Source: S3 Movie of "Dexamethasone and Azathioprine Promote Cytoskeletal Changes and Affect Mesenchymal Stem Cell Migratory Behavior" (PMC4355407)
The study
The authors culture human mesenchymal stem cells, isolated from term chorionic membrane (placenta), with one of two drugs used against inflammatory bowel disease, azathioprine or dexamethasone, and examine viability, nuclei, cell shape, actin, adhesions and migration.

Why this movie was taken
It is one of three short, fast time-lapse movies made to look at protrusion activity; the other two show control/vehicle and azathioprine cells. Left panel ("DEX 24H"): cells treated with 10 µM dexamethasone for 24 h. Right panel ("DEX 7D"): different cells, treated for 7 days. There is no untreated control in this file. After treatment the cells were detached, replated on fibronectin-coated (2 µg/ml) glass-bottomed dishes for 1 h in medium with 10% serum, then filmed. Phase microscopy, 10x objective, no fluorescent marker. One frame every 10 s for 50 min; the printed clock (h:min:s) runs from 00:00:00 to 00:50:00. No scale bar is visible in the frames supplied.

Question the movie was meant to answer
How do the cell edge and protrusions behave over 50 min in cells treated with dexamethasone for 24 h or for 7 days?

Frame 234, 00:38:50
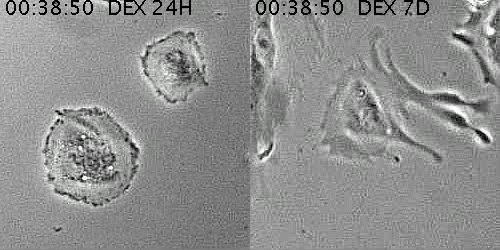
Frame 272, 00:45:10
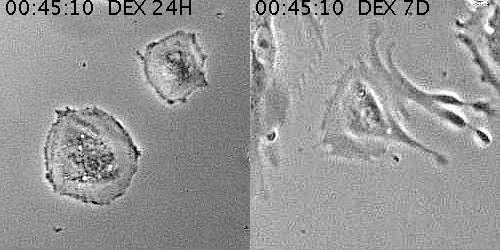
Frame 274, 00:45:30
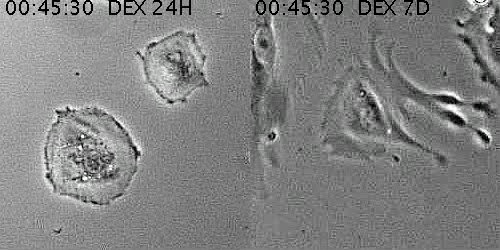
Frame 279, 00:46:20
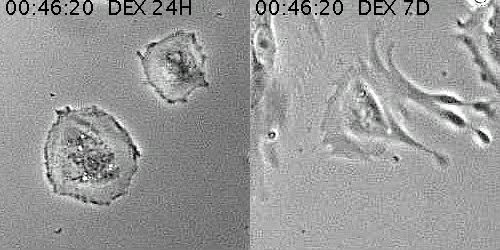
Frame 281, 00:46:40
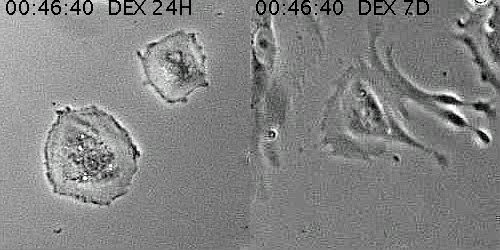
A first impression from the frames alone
Sister branches bead in register, each with a swelling, a neck and a terminal bulb side by side. Seen: by about 00:37 to 00:45 both branches show the same order of proximal swelling, thin neck and distal bulb, and the two proximal swellings lie next to each other. The terminal parts differ: the side branch ends in a small fan that darkens into a bulb, the older one in a rounded bead. The pattern then stays nearly fixed to the end. Inference: a shared cause such as tension or loss of cytoskeletal support from the common shaft could bead both at once (pearling), which is more specific than two unrelated retractions. Two independent branches matching by chance cannot be excluded from one arm.

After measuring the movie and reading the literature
Two branches reach similar beads by different routes
In one drug-treated stem cell, two side-by-side arms end up with the same swelling-neck-bulb outline, but one bulb is what is left of a shrinking tail and the other is a newly spread tip, and some untreated cells in the same study also make beaded or knobbed arms.

What cannot be tested comes first: there is one pair of branches in one cell, with no actin, membrane or force information, so the cause of the beading is inference.

The picture the first reader described is there. In the central cell treated for seven days, the long arm splits in two, and by about 37-45 min each branch carries a dark swelling, a thin neck and a terminal bulb, the swellings side by side. Swelling-to-bulb distance is about 36 and 34 pixels, worked out from a check. There are no duplicate frames, drift is at most about 2 pixels and a fixed speck keeps its contrast; neighbouring cells do darken mildly, and the beads are clipped at black.

The histories differ. The lower branch begins as a flat sheet joined to a long dark rod, which shortens into the bead; its neck is essentially inherited. The upper branch appears at about 15-17 min as a faint protrusion, extends, and near 28-30 min puts out a second fan, and the link between fans thins. One bulb is a shrinking tail, the other an advancing tip.

What the two share is the proximal part. Both swellings are former flat lamellae that narrow as they darken in place. Half-darkening comes at 30.0 and 32.3 min, a quarter at 25.7 min in both, and the necks clear at 35.7 and 39.5 min. This closeness speaks for some common influence, and so does the darkening cell body. But two monotone curves correlate anyway (0.96, 0.91), and after detrending nothing positive remains (-0.14, -0.48). A third arm, not from the shaft, also gains a neck and small fan, which fits a cell-wide trend better than a signal from the shaft. Integrated swelling signal rises, so added material is not excluded.

Simultaneous pearling from a shared shaft is not supported: two beads per branch allow no wavelength test, one neck predates the event, and one tip advances.

Beaded arms are not confined to dexamethasone. In S4, untreated cells form bead strings, and in one cell two neighbouring arms carry swellings or knobs together around frames 58-66. Azathioprine cells condense and re-spread tips within minutes. The exact in-register pattern was seen in neither of the other two fast movies; S4's 10 min interval cannot test timing.

The paper reports unstable protrusions after seven days of dexamethasone, citing this movie, and Fig. 5V-X shows thin knobbed arms; no passage found describes beading in register. Searches found no match but also missed the classic pearling papers, so that absence is weak. I score it as real but ordinary arm remodelling.

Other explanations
1. Slow cell-wide contraction or rounding as a common trigger (about 20%; compatible with the above). For: nuclear region darkens (2nd percentile -50 to -71), both swellings darken together, third arm gains a neck. Against: upper tip and third arm advance meanwhile; detrended curves do not match; neighbouring cells also darken mildly, so part may be imaging.
2. Pearling triggered at once from the common shaft (about 5%). For: similar spacing, close swelling times, rising integrated swelling signal. Against: lower neck present from the start; upper distal part an advancing fan; necks clear about 4 min apart; swellings narrow. Only two beads per branch, so no wavelength test; tension and osmotic tests cannot be run.
3. Two unrelated events matching by chance (about 5%). With one pair it cannot be excluded.
4. Organelles or a package travelling in (about 3%). Against: swellings darken in place. Organelles are not resolved.
5. Optical or contrast artefact for the whole effect (about 2%). For: mild darkening of neighbours, clipping, halos. Against: speck constant, change in the swellings much larger.

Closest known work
Nearest opened: PMC4355407 (source, read in part): same movie, reports unstable protrusions at 7 d DEX. Left over as new: only the description of two sister branches reaching one outline by different routes, n = 1 pair.
PMC5660205 (opened by keyword: beading, pearling, instability gave no match; abstract seen): fly axon diameter set by coupled axial and circumferential tension; same general idea, no sister-branch beading found.
PMC10848534 (opened by keyword): marrow MSC protrusions made by moving nuclei after neural induction; different cause.
PMC12338549 (opened by keyword): no relevant passage.
PMC3705140 and PMC7617726 (abstracts only, not opened): growth cone collapse modes; migrasomes as local swellings on retraction fibres.
Pearling of cell processes after cytoskeletal loss or osmotic shock is background knowledge; my searches did not return the primary papers, so the known kind rests on background and on the S4 control, not on an opened pearling paper.

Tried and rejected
Detrended correlation for shared finer events: none, with one pair and smoothed data, so a weak test. Drift and duplicate frames: not the cause. Global contrast: speck constant, but neighbours darken mildly, so a small contribution is not excluded. Travelling swellings: centroids static. Drug-specific beading: not claimed, since untreated S4 cells show beaded arms. The third arm as a no-neck control failed: it gained a neck, though without a dark proximal swelling. The upper path crosses an unidentified dark object at 0-12 min; timings use only later frames.

